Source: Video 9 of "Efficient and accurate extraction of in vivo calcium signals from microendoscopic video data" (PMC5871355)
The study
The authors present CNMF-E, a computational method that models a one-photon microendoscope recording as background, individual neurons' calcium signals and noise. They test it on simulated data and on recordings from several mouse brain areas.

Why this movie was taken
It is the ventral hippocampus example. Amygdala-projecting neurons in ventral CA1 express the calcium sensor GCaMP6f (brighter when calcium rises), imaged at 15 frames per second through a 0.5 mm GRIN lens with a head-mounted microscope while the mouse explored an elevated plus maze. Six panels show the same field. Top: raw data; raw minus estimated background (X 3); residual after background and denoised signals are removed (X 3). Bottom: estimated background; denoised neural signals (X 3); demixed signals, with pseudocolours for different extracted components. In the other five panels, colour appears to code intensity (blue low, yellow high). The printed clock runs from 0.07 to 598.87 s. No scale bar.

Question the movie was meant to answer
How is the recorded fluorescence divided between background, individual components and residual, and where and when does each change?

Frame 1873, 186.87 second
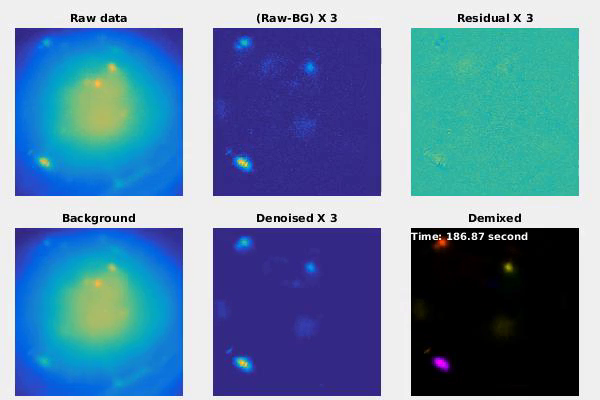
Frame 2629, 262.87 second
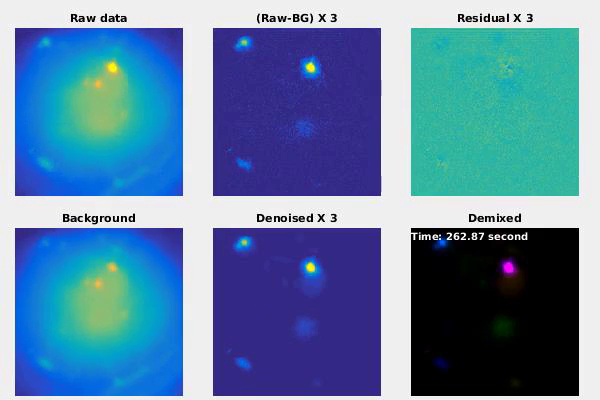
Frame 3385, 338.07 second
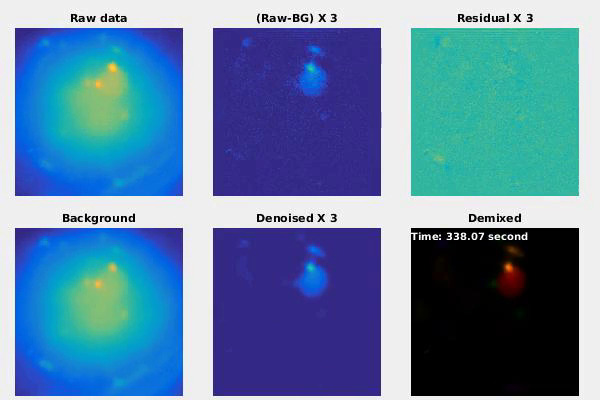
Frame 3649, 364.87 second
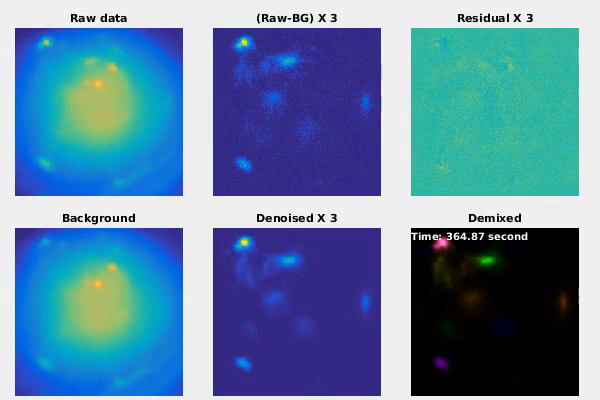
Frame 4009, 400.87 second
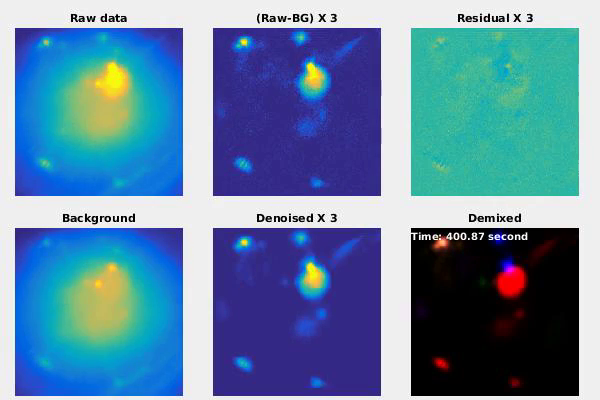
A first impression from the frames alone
Thin process-like source flashes only at some rounded surges. Frames: the slender source is clear at 188 and 401 s, when the rounded source is very bright, but not at 90, 171, 338, 462 or 599 s, when the rounded source is still evident. Notes also report it near 4, 88, 329 and 459 s and gone within about 1.2 s after the 401 s flash. Inference: a dendrite of the same neuron may be recruited only by strong bursts and clear calcium faster because of its high surface-to-volume ratio. A separate axon or neuron driven by the same event is also possible. A graded signal falling below the display floor could mimic a threshold.

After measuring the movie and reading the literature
A thin process flashes with every cell surge
A thin streak beside one large hippocampal cell lights up briefly at the start of all 18 surges of that cell, not just some of them, and may be a fast-clearing branch of that cell that the software listed as a separate component.

Two tests that would prove this could not be run: physical continuity (two-photon tracing) and onset lag at the full 15 Hz. The continuity check that could be made was neutral to negative, since the raw profile just outside the soma equals its flanks. Everything below concerns one cell-and-streak pair in one recording.

Amygdala-projecting neurons of ventral CA1 were imaged through a lens. One large rounded cell surges repeatedly, and a thin oblique streak lies beyond it. The first reader thought the streak joined only the strongest surges.

The streak is real. It exceeds its flanks after background subtraction and in raw data, by 0.69-1.25 units at 5 of 5 events against a frame-to-frame SD of 0.19. The demixing model did not create it.

The selectivity is not real. In 11 of 11 kept frames showing the streak, the cell is rising; shifted controls give at most 3 coincidences. In 10 of 10 non-rising frames with the cell bright, the streak is at or near baseline. The reader's negatives were viewed after onset. The kept frames alone show the streak at only 12 of 18 surges, but they are 0.8-1.2 s apart. The authors' traces fill the gap: in Figure 8D, component 24 spikes at 9 of 9 transients of component 1, and in Video 10 at 18 of 18 surges, including weak ones at 208, 480 and 483 s. Four small marks at 248, 425, 558 and 582 s match no surge.

What remains is a kinetic difference. Streak time constants are at most 0.25-0.41 s at five clean events and 0.55-0.76 s at three others; the cell mostly decays over 3-5 s. The streak-to-soma ratio collapses within 0.8 s, which excludes scattered soma light, and raw contrast vanishes too, which argues against a display floor or background subtraction.

The best reading is a neurite of the same cell, active at each surge and clearing faster (about 70%). The footprint reaches back toward the soma. A synchronous separate cell or axon stays possible (about 22%). A nearby blob, often active at the same onsets but also alone, shows what partial sharing looks like. Dendrite versus axon, and the cause of fast clearing, are untested.

Faster dendritic kinetics and tight soma-dendrite coupling are established, nearest in PMC6974354. The paper plots the relation without remark. What is left is a modest methodological point: one listed component is probably part of another cell.

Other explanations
1. Threshold recruitment only by strong bursts (the reader's idea): about 5%. For: slender size varies; 6 of 18 surges lack it in the kept frames. Against: 18 of 18 in the authors' traces, including weak surges at 208, 480 and 483 s, with smaller but present spikes. Not a clean graded law either: the weak 82 s surge has a full-height spike. 
2. Separate neuron or axon driven synchronously: about 22%. For: own component, different colours, unmatched small marks, no resolved join. Against: one-to-one matching and footprint geometry. A nearby blob shows partial sharing: it often flashes at these onsets but also fires alone (10 kept frames); no equally clear solo event is seen for the slender source. 
3. Leakage or scatter of soma light: <2%. Slender/round ratio falls from about 0.05 to about 0 in 0.8 s while the soma remains near 70%. 
4. Display floor hiding a slow tail: about 3%. Raw panel shows no remaining contrast, though a tail under about 0.2 raw units would be missed. 
5. Background model absorbing the slow tail: about 3%. Same raw evidence; background contrast change mostly <0.2, one value 0.36 at one kept frame after 459 s. 
6. Motion or focus shift: <3%. Judged from the locking to this cell's onsets; not measured separately.

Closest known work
Nearest: PMC6974354 (opened at passages): two-photon imaging of soma, trunk and tuft of V1 layer 5 cells; highly coupled transients, soma rise and decay slower than dendrites, small events attenuating with distance. Same: coupled events and faster kinetics in the process. Differs: cortex, known morphology, many cells. PMC6664352 (opened at passages): review; somatic calcium decay expected to be longer than proximal dendritic decay because of larger volume; backpropagating spikes. PMC9795003 (opened at passages): cultured hippocampal pyramidal cells; dendritic signals develop faster and smaller than the soma's. PMC10153397 and PMC13475495 (abstracts only): CA3 apical dendrites and soma in vivo; the second says dendritic activity is generally synchronous with the soma. What is left as new: only the reading of one already plotted component (24) as probably part of another (1). The literature search was limited.

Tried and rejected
Threshold reading: rejected. Leakage: rejected on ratio change. Same-component test by demixed colour: colours differ at 4 and 328 s, so separate components. Fast out-of-focus halo around the soma as a dendritic arbor: visible in the event average but not specific; only 8 of 70 background jumps fall on soma rises, and halo size does not correlate significantly with slender size (rho 0.32, p 0.13). Finer sampling through view_frames: snaps to kept frames. Opening Video 9 again: not allowed. Onset lag: not measurable at 0.8-1.2 s. Amplitude linearity: unsettled; slender against round rise rho 0.55, against round level rho 0.50, n=24 rise frames, both confounded by phase within the surge, and Video 10 spike tops run into the trace above.

